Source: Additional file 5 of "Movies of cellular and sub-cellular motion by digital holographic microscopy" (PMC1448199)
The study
The authors build an off-axis digital holographic microscope, in which 532 nm pulsed laser light passing through the specimen interferes with a reference beam on a camera. From each hologram a computer calculates amplitude and phase images at a chosen focus. They film living microbes and cells this way.

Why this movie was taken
It is the raw hologram series, at higher magnification, of one living paramecium, from which companion amplitude, phase and unwrapped phase movies were made. The animal was slowed with the thickening agent methylcellulose to keep it in the field of view. No stain or fluorescent marker is used. Single grey-scale panel: the fine stripes are interference fringes between object and reference light, and the specimen alters their shape and contrast. The hologram is recorded out of focus, so this is not an ordinary image of the cell. Image area 80 x 80 µm (about 0.18 µm per pixel). Laser and camera were triggered at 20 Hz; the time between movie frames is not stated, and about half of the frames are repeats.

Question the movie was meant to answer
Does the paramecium, or anything within it, move or change during the recording, and where in the field?

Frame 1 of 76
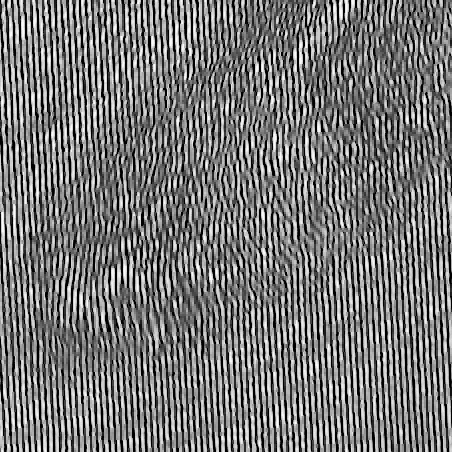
A single paramecium, a large ciliate, lies obliquely across the field with one end inside it and the rest of its body running out past the opposite corner. Its cytoplasm, packed with protein, organelles and food vacuoles, slows light more than the surrounding medium does. The straight fringes of the open medium therefore become bent, broken and low in contrast along a broad band, which spreads beyond the true cell edge because the hologram is out of focus.

In paramecia generally, thousands of cilia anchored in a stiff pellicle beat in coordinated waves and drive the cell forward in a spiral. An oral groove sweeps in food, cytoplasmic streaming carries food vacuoles around the cell, and contractile vacuoles fill and expel water. Methylcellulose loads the cilia with viscous drag, so swimming slows while internal activity can continue. The recording asks which of these motions persist, and where.

For now the cell is extended, with no gross rupture evident. Refocused from this same hologram, its visible end tapers to a blunt point. About 40 µm behind the tip lies a round body roughly 8 µm across that slows light less than the cytoplasm around it, so it is watery and probably a vacuole; a similar body lies about 75 µm from the tip. Neither nuclei nor cilia can be identified. Paramecium caudatum has a pointed rear (PMC8208649), but the species is not stated, so front cannot be told from rear. One frame cannot show whether the cell is moving.

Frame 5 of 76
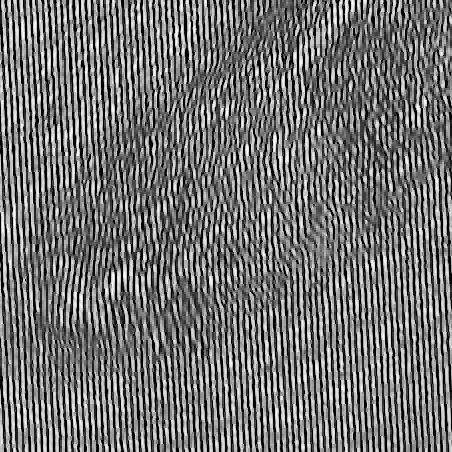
The paramecium holds its position over this short interval. The strongly bent fringes at its visible end, and the low-contrast patch on the flank just behind it, stay where they were, so the cell makes no clear forward or backward advance and does not visibly contract. That fits an animal held by viscous methylcellulose, although a few frames are too brief to tell a slow swimmer from a stationary one.

The body is not optically frozen, however. Farther from the visible end, the fine breaks and bends in the fringes rearrange from frame to frame, while the fringes in the open medium stay straight and regular. Something in or on the cell is therefore probably shifting: beating cilia, moving cytoplasmic granules or a slight rocking of the whole body could each do this. The changes have no consistent direction, and the out-of-focus hologram mixes light from surface and interior, so they cannot yet be assigned to streaming or to any one organelle.

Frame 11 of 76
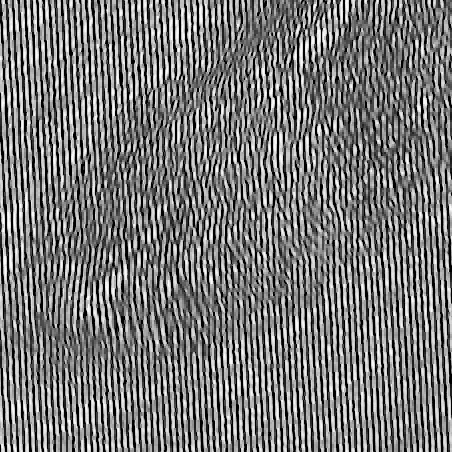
The paramecium's main change now is inside it: the watery vacuole about 40 µm behind the visible end begins to shrink. In the refocused hologram it narrows from about 7 µm to 6 µm across, and the bright point it makes by acting as a weak diverging lens loses about a third of its strength. The similar body farther back does not change, so a general shift of focus does not explain it. A contractile vacuole starting to expel its water is the likeliest cause, although a food vacuole shrinking or moving out of view is not excluded.

The cell makes no clear headway and does not contract; its outline shifts by less than half a micrometre. Fine activity continues along the flank leading back from the visible end and deeper in the body, where short fringe segments form, fade and re-form without travelling steadily in one direction. Beating cilia or moving granules beneath the pellicle could each do this, and no metachronal wave or streaming path can be followed.

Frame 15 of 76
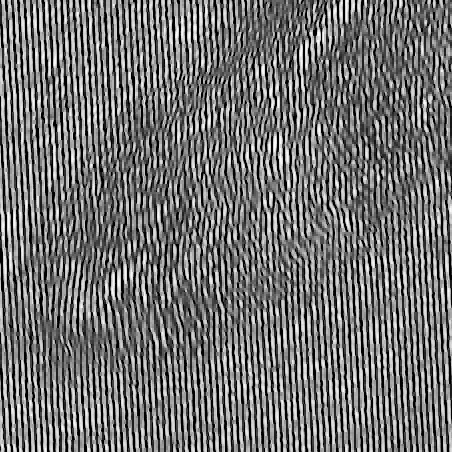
The paramecium's mid-body vacuole is collapsing. Refocused, its watery core narrows to under 5 µm by frame 13 and by frame 15 no longer has a clear border, and the light-slowing cytoplasm closes in where it lay. The similar body farther back keeps its size and strength. A round, watery compartment that vanishes in place while its neighbour holds is best explained as a contractile vacuole discharging; no pore or outflow can be seen, so a food vacuole that changes or leaves remains possible.

The cell itself stays in place, and its small-scale activity goes on widely, slightly more in the middle and far body than along the flanks. The coarse outline holds while fine detail changes, which argues against an appreciable roll. Beating cilia or jostling cytoplasmic granules probably contribute. Streaming is not excluded, because so few frames might carry contents too short a distance to recognise. The visible end neither advances nor contracts.

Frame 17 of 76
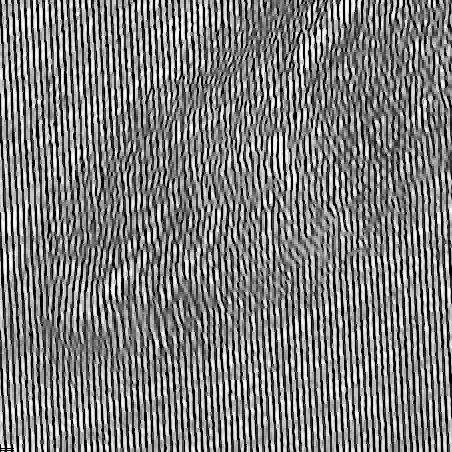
The paramecium's vacuole finishes losing its distinct watery core: in the refocused hologram the mid-body patch now differs from the surrounding cytoplasm by only about half as much as it did when the vacuole was full. What remains is a diffuse, mottled area, as would be expected if its fluid had left and cytoplasm had moved in.

Otherwise the cell remains parked, and its coarse architecture holds, with no measurable swimming, contraction or roll. Structures that bend light persistently are probably bulky or anchored, such as dense inclusions, the other vacuole-like body or the relief of the stiff pellicle.

Short fringe segments again join, split and change tilt between them. Fringe contrast also rises in the open medium, probably through laser or reference-beam variation, so brightening within the cell is not evidence of activity; only the altered fringe shapes are. These show no shared direction, which fits beating cilia or jostling granules better than a coherent stream, but does not separate the two.

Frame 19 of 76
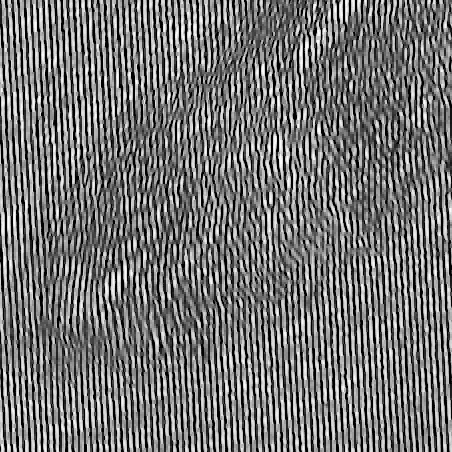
The paramecium's mid-body vacuole has gone: refocused, no round watery body remains there, only a mottled patch, while the similar body farther back is unchanged. The collapse has therefore ended without any sign yet of refilling, which fits a contractile vacuole just after discharge.

The cell stays parked, with no swimming or contraction, and fine activity continues, a little stronger in the far and middle body than along the flank. Short fringe segments join, split and change tilt between landmarks that persist. The high-contrast fringe group in mid-body loses some brightness, which illumination changes could explain.

This patchiness fits small movers on a stable cell, probably cilia or jostling granules. In swimming paramecia cilia beat at roughly 10 to 20 Hz (PMC8208649), and methylcellulose should slow them. If distinct images are spaced near the 20 Hz trigger rate, each would catch cilia at a widely separated phase of their stroke, so a metachronal wave could look like directionless flicker. Its absence here is therefore not evidence against ciliary beating.

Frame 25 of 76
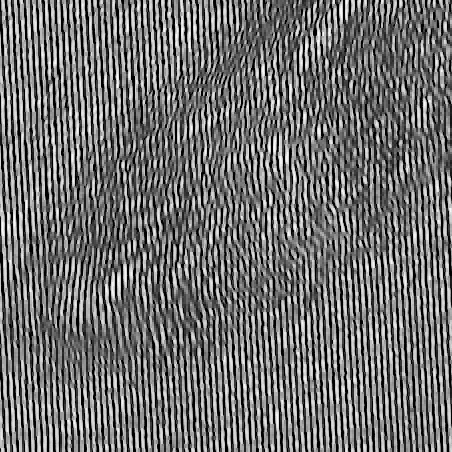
The paramecium stays parked, with no regrowth of the vacuole that emptied in mid-body. Its fine activity is widespread and strongest in mid-body, around the place the vacuole occupied, rather than along the flanks. Granules and cytoplasm resettling there could add to it, but that is a guess. Along the flank leading back from the visible end, short fringe segments also break, rejoin and change tilt while the margin holds.

A fixed margin with restless detail suggests that the pellicle is steady while something small moves on or beneath it. Cilia are good candidates: in paramecia they are about 10 µm long but only about a fifth of a micrometre thick (PMC8208649), so each would disturb the light only slightly. Their beat could persist without visible headway if drag or contact with a surface restrains the body. No wave or stream can be traced.

The bright fringe group at the visible end shifts by a few micrometres and back, but in step with the fringes in the open medium, so the interferometer rather than the cell is the likely cause.

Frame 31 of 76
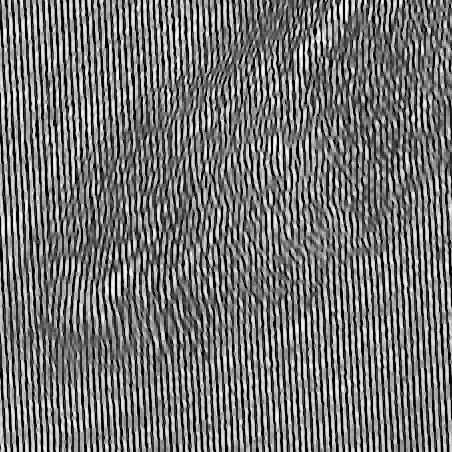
The paramecium stays parked and uncontracted, while its restless fine structure is slightly more evident in the part of the body near where it leaves the field. There, short fringe segments join, split and change tilt in each successive distinct image, yet the strongly bent group by the flank and the brighter group in mid-body remain recognisable in their old places. The fluctuation has not built into a net displacement, which suits something moving back and forth, such as cilia, or granules jostling locally, rather than bulk transport of large contents. Slow streaming could still go unnoticed, because the real time elapsed is unknown.

The mid-body vacuole that collapsed earlier has not visibly refilled. If it is contractile, this is expected: in paramecia water normally collects for several seconds or longer before the next discharge, and this interval may last less than a second.

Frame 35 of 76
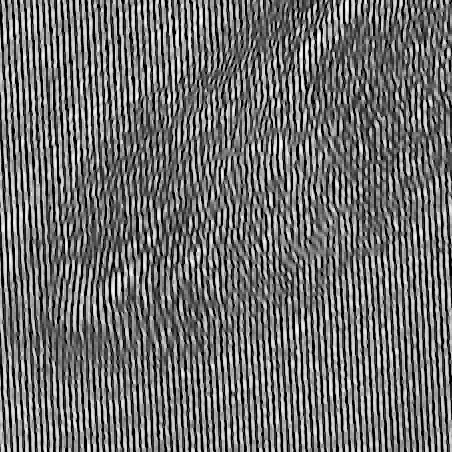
The paramecium still neither swims off nor contracts, but its whole outline is nudged sideways by about a third of a micrometre, both flanks moving the same way toward the flank opposite the more active-looking margin. A slight swing of the body, or a disturbance of the stage, would explain it; it is far too small to count as swimming.

Fine activity is again spread over much of the cell, strongest in mid-body and toward the opposite flank, and weaker along the flank leading back from the visible end. Regions rise and fall together rather than taking turns, so nothing shows activity moving from one part of the cell to another. Movers distributed over the cell, such as body cilia and cytoplasmic granules, together with small bodily nudges, explain this better than a single local source such as the oral groove. In other work, paramecia resting against a surface often quieten their body cilia while the oral cilia keep beating; the blurred hologram cannot show whether that is happening here.

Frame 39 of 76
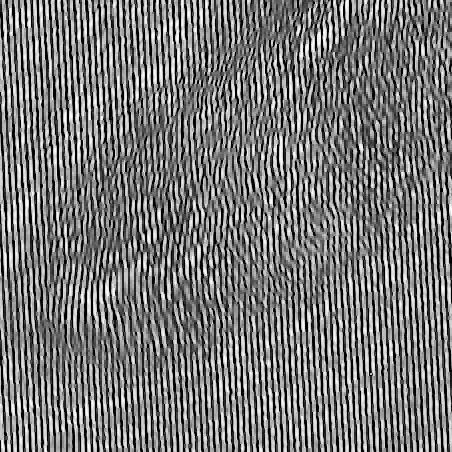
The paramecium stays parked and uncontracted, and the coarse-looking change at its visible end is probably not biological. In the latest distinct image the bright, bent fringe group re-forms roughly 3 µm nearer the tip. All the fringes in the open medium jump at the same moment by about an eighth of their spacing, and smaller relocations of this group earlier in the recording also kept step with such jumps. The outline of the tip itself, refocused, moves by only a few tenths of a micrometre. A drift of the reference light therefore explains the change better than an inclusion shifting beneath the pellicle, a tilt of the tip or cilia changing position.

Elsewhere, short fringe segments continue to rearrange throughout the cell without a shared direction, but because of that jump this interval is a poor one for judging how much of the flicker comes from cilia or granules.

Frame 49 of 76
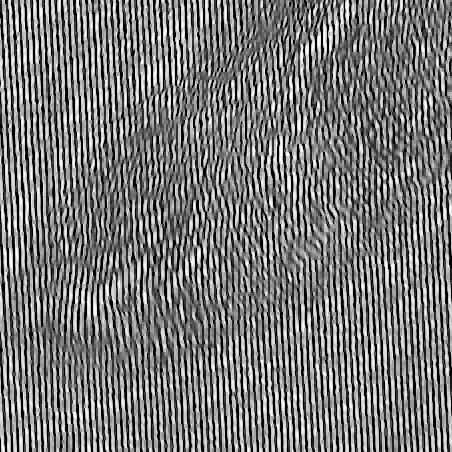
The paramecium remains parked, with small whole-body nudges: its outline shifts sideways in one step of about 0.4 µm partway through, both flanks together, and fine structure changes more than usual throughout the cell at that step. Some of the flicker is therefore the cell being displaced slightly, not cilia or granules rearranging within it.

Fine activity is strongest in mid-body, where the vacuole emptied earlier, and weaker along the flank leading back from the visible end. Short fringe segments break, rejoin and change tilt without a shared direction, while the pale patch on the opposite flank and the strongly bent group farther along the body persist. Beating cilia or local granule motion probably contribute, with no traceable streaming.

At the visible end, the bright, bent group returns toward its former place and then brightens nearer the tip again, still in step with the fringes in the open medium. It is not evidence of rocking, of cilia changing position or of an inclusion moving.

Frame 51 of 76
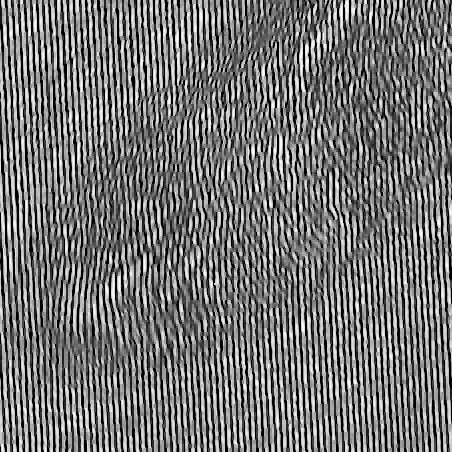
The paramecium holds its position and shape, with fine activity across the whole body rather than along one flank. Between these two images the low-contrast gap in the flank leading back from the visible end becomes smaller and broken up, with short fringe segments reappearing across part of it, while the pellicle's outline stays put.

The fringes in the open medium jump at the same time, so much of this local change in contrast may come from the reference light. The gap therefore cannot be treated either as a fixed structure or as proof of moving cilia or granules there. It does not resemble the earlier vacuole collapse, in which a round, watery body shrank progressively. At the visible end the bright, bent group moves back from the tip, again together with the medium's fringes.

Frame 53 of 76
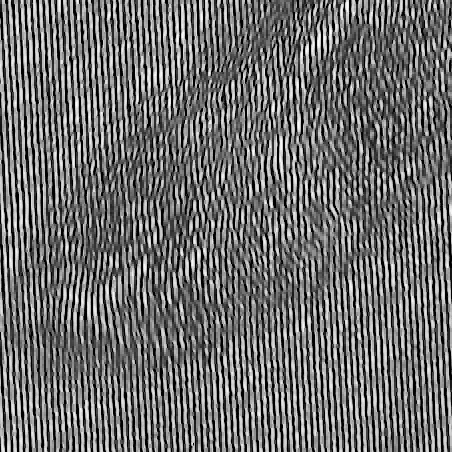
The paramecium stays parked, and both changes that stand out here reverse those of the previous step. The bright, bent group at the visible end again re-forms about 3 µm nearer the tip, and the low-contrast gap along the adjoining flank is again a more continuous streak. The fringes in the open medium have jumped back by nearly the same amount. A back-and-forth in the reference light therefore accounts for the pair more simply than cilia reaching the same positions, a rocking tip or an inclusion jostling to and fro.

The cell's own outline moves by only about 0.2 µm, so there is no advance or contraction. Smaller changes persist throughout the body, a little stronger in the far part than elsewhere, and probably include ciliary beating and granule motion. No wave or stream can be traced.

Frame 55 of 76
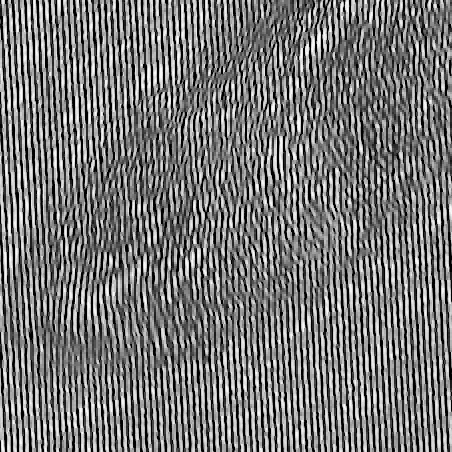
The paramecium keeps its place and form, and this interval gives a cleaner view of its own activity, because the fringes in the open medium hardly move. The light field within the cell still changes about three times as much as that in the medium, fairly evenly but slightly more in the far part of the body. Along the flank there, several blurred, low-contrast patches shrink or break up as short fringe segments reconnect across them, while the high-contrast group in mid-body and the bent group nearer the flank stay where they were.

Such selective change fits small movers, probably cilia or granules near the surface, better than a roll of the whole cell, but it does not separate the two or show a direction of flow.

At the visible end, the bright, bent group stays where it was, as the medium's fringes do, so nothing indicates a tilt or an inclusion there.

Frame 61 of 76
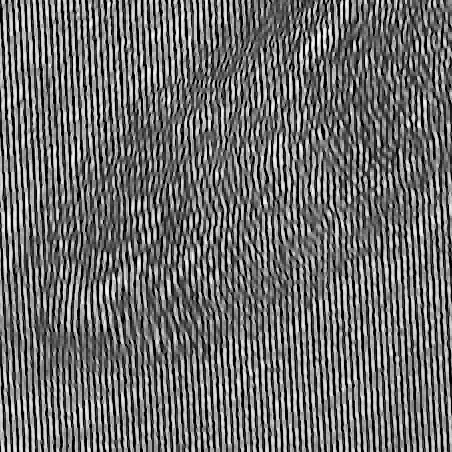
The paramecium shifts slightly as a whole: after drifting sideways by a little over 1 µm since the start, its outline steps back by about half a micrometre in the last distinct image, both flanks moving the same way. Fine structure changes throughout the cell at that step, most in mid-body. A body held by drag or contact that swings and partly recoils would do this, as would a nudge to the stage; it is neither swimming nor contraction.

Along the flank leading back from the visible end, the low-contrast gap first holds as a streak and then breaks into short, dim segments. The bodily step could itself produce that, so it is not clear evidence of cilia or granules. No directed stream or refilling vacuole is apparent.

The bright, bent group at the visible end stays on the tipward side, as do the fringes in the open medium. Its persistence therefore says nothing about a held tilt of the tip or a settled inclusion.

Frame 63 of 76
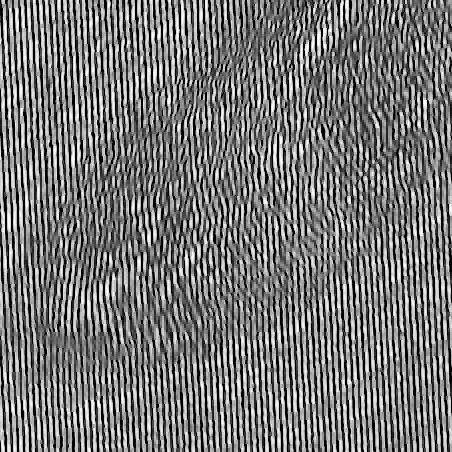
The paramecium is at its quietest here: it stays parked and uncontracted, and its fine structure changes less between these two images than at any other step. The medium's fringes are also nearly still, so the small remaining change, about four times that in the medium, is probably the cell's own. It is greatest in mid-body and next in the far part, where a dim patch toward the opposite flank carries clearer, more steeply tilted fringe segments while neighbouring groups hold.

Cilia changing position or granules jostling beneath the pellicle remain the likelier causes; nothing shows flow or a vacuole event. The lull shows that much of the larger flicker at other steps comes with whole-body nudges or shifts of the reference light. At the visible end, the bright, bent group keeps its place along with the medium's fringes.

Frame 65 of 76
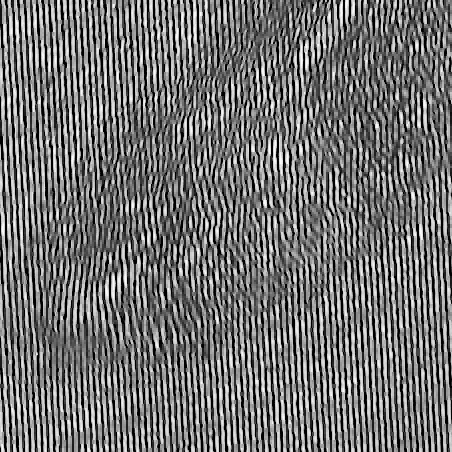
The paramecium stays parked and uncontracted, and what stands out in this step comes mostly from the light rather than the animal. The fringes in the open medium jump, and the bright, bent group at the visible end moves back from the tip to about where it lay early in the recording. Its tipward position was therefore not lasting, and neither a held tilt nor a settled inclusion is needed to explain it.

Along the flank leading back from that end, short, high-contrast fringe segments weaken or break up and the dim patch beside them becomes more continuous, while the margin does not move. Once the jump is allowed for, this flank changes least and the middle and far body most. Small movers such as cilia or granules probably continue everywhere at a low level, with no traceable wave or stream.

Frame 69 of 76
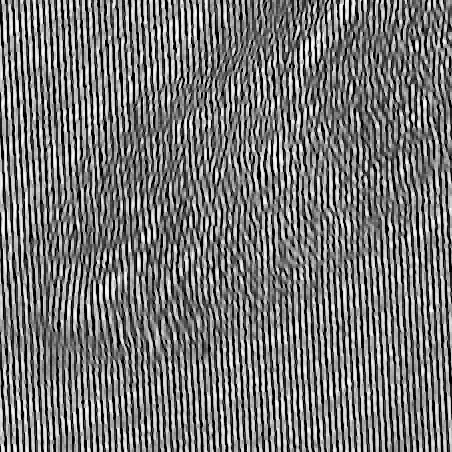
The paramecium stays parked and uncontracted, with fine activity over much of the body, strongest toward the opposite flank and in mid-body. In the far part along that flank, a broad, blurred zone narrows to a more compact patch as longer, clearer fringes reconnect around it, while the pale patch nearer the visible end and the high-contrast group in mid-body remain recognisable. Because neighbouring landmarks hold, cilia changing position or granules jostling near the surface fit better than a roll of the whole cell. Earlier blurred patches broke up and re-formed in a similar way, so this one narrowing shows neither flow nor a vacuole discharge, and part of the gain in contrast may come from the laser.

At the visible end, the bright, bent group brightens nearer the tip again, once more in step with the fringes in the open medium. It reports the reference light, not a tilt or an inclusion.

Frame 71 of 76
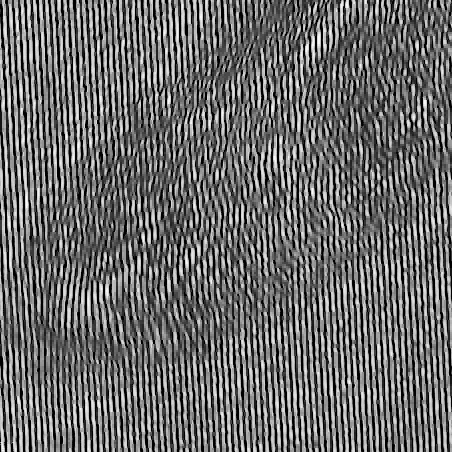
The paramecium stays parked and uncontracted, and its restless activity is spread fairly evenly over the body. Along the flank leading back from the visible end, just inside the margin, short fringe segments fade or break up and the low-contrast patches between them become broader and more continuous, while the outer limit of the disturbance barely moves. This is the same flicker seen there before, so it adds no new event. Cilia at new stroke positions, or granules jostling beneath a steady pellicle, would probably produce part of it. Fringes in the open medium also change, so some of the lost contrast may come from the laser or reference beam. No wave, stream or refilling vacuole can be traced.

At the visible end, the bright, bent group redistributes its brightness slightly toward the tip as the medium's fringes shift, so it is no sign of tilt. The mid-body high-contrast group and the bent group by the flank also remain recognisable, which argues against a whole-cell roll.

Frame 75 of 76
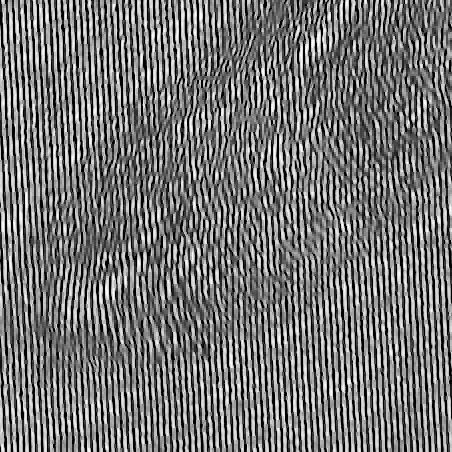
The paramecium ends the recording parked and uncontracted, with its outline jogging sideways by about 0.4 µm and partly back and fine activity continuing around a held shape, most of all in mid-body. Along the flank leading back from the visible end, the blurred, low-contrast patches that had broadened break up again as short fringe segments reconnect across them, although that jog and better fringe contrast in the medium may account for part of this. The slight retreat of the bright group from the tip again accompanies a shift of the medium's fringes.

Over the whole recording, the clearest event is the early collapse in place of a watery vacuole in mid-body, probably a contractile vacuole discharging, with no clear refilling by the end. The cell also swings sideways by a little over 1 µm and partly returns, without net swimming. Elsewhere the internal pattern changes gradually, far more than the medium does; beating cilia under viscous drag and jostling granules are probably involved, but they cannot be separated, and no coherent cytoplasmic stream can be traced.

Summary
A paramecium swims by beating thousands of cilia rooted in a stiff pellicle, while its cytoplasm can circulate food vacuoles and its contractile vacuoles expel water. Methylcellulose loads the cilia with drag. Here the cell stayed parked and uncontracted, but one organelle clearly changed. Refocused from these holograms, a round body about 8 µm across, some 40 µm behind the visible tip, slowed light less than the cytoplasm around it and so was watery. It shrank in place through frames 7–13, had lost its distinct core by about frame 17, and did not clearly refill by frame 75. A similar body about 75 µm from the tip kept its size. The likeliest reading is a contractile vacuole discharging.

The outline also drifted sideways by a little over 1 µm by frame 57, both flanks together and slightly more near the tip, then stepped back by about half a micrometre at frame 61. Fine structure kept changing throughout the body, usually most in mid-body and the far part. The bright fringe group at the visible end appeared to shift toward the tip at frames 39, 47–49 and 53–61, and to return at frames 51 and 65, but it followed shifts of the fringes in the open medium and so does not report the cell. Frame spacing is unstated. If the 38 distinct images were taken consecutively at 20 Hz, the movie lasts about 2 s and the collapse well under 1 s.

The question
Yes, something within the paramecium changes: a watery vacuole in mid-body empties between about frames 7 and 17, and the fine internal pattern keeps rearranging. When the medium's fringes are steady, the light field in the cell still changes about four times as much as in the medium between images. The cell as a whole does not swim, contract or visibly roll, although it sways sideways by about 1 µm. The moving fine structures cannot be identified: cilia and granules both remain possible, and no coherent stream or metachronal wave can be traced.

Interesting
First, a vacuole collapses while a similar one nearby does not. A contractile vacuole discharging fits its shape, its watery contents and its disappearance in place. A food vacuole that shrinks or moves out of view is the alternative. Confidence is high for the collapse and moderate for its cause. A longer recording with known timing should show refilling and a repeat at the same place, and changing the osmotic strength of the medium should alter the rhythm.

Second, activity persists without headway. The cilia may beat against overwhelming drag, the cell may be held by contact with a surface, or the flicker may come mainly from granules. Confidence is high for the lack of swimming, low for its cause. Tracking beads in the medium would reveal ciliary flow; nickel ions, which immobilise cilia, should remove ciliary flicker.

Third, the body sways by about a micrometre and partly recoils in small steps. Cilia could push a restrained cell this way, or the stage could have been nudged. Confidence is moderate for the sway, low for its source. A bead stuck to the slide in the same field would separate the two.

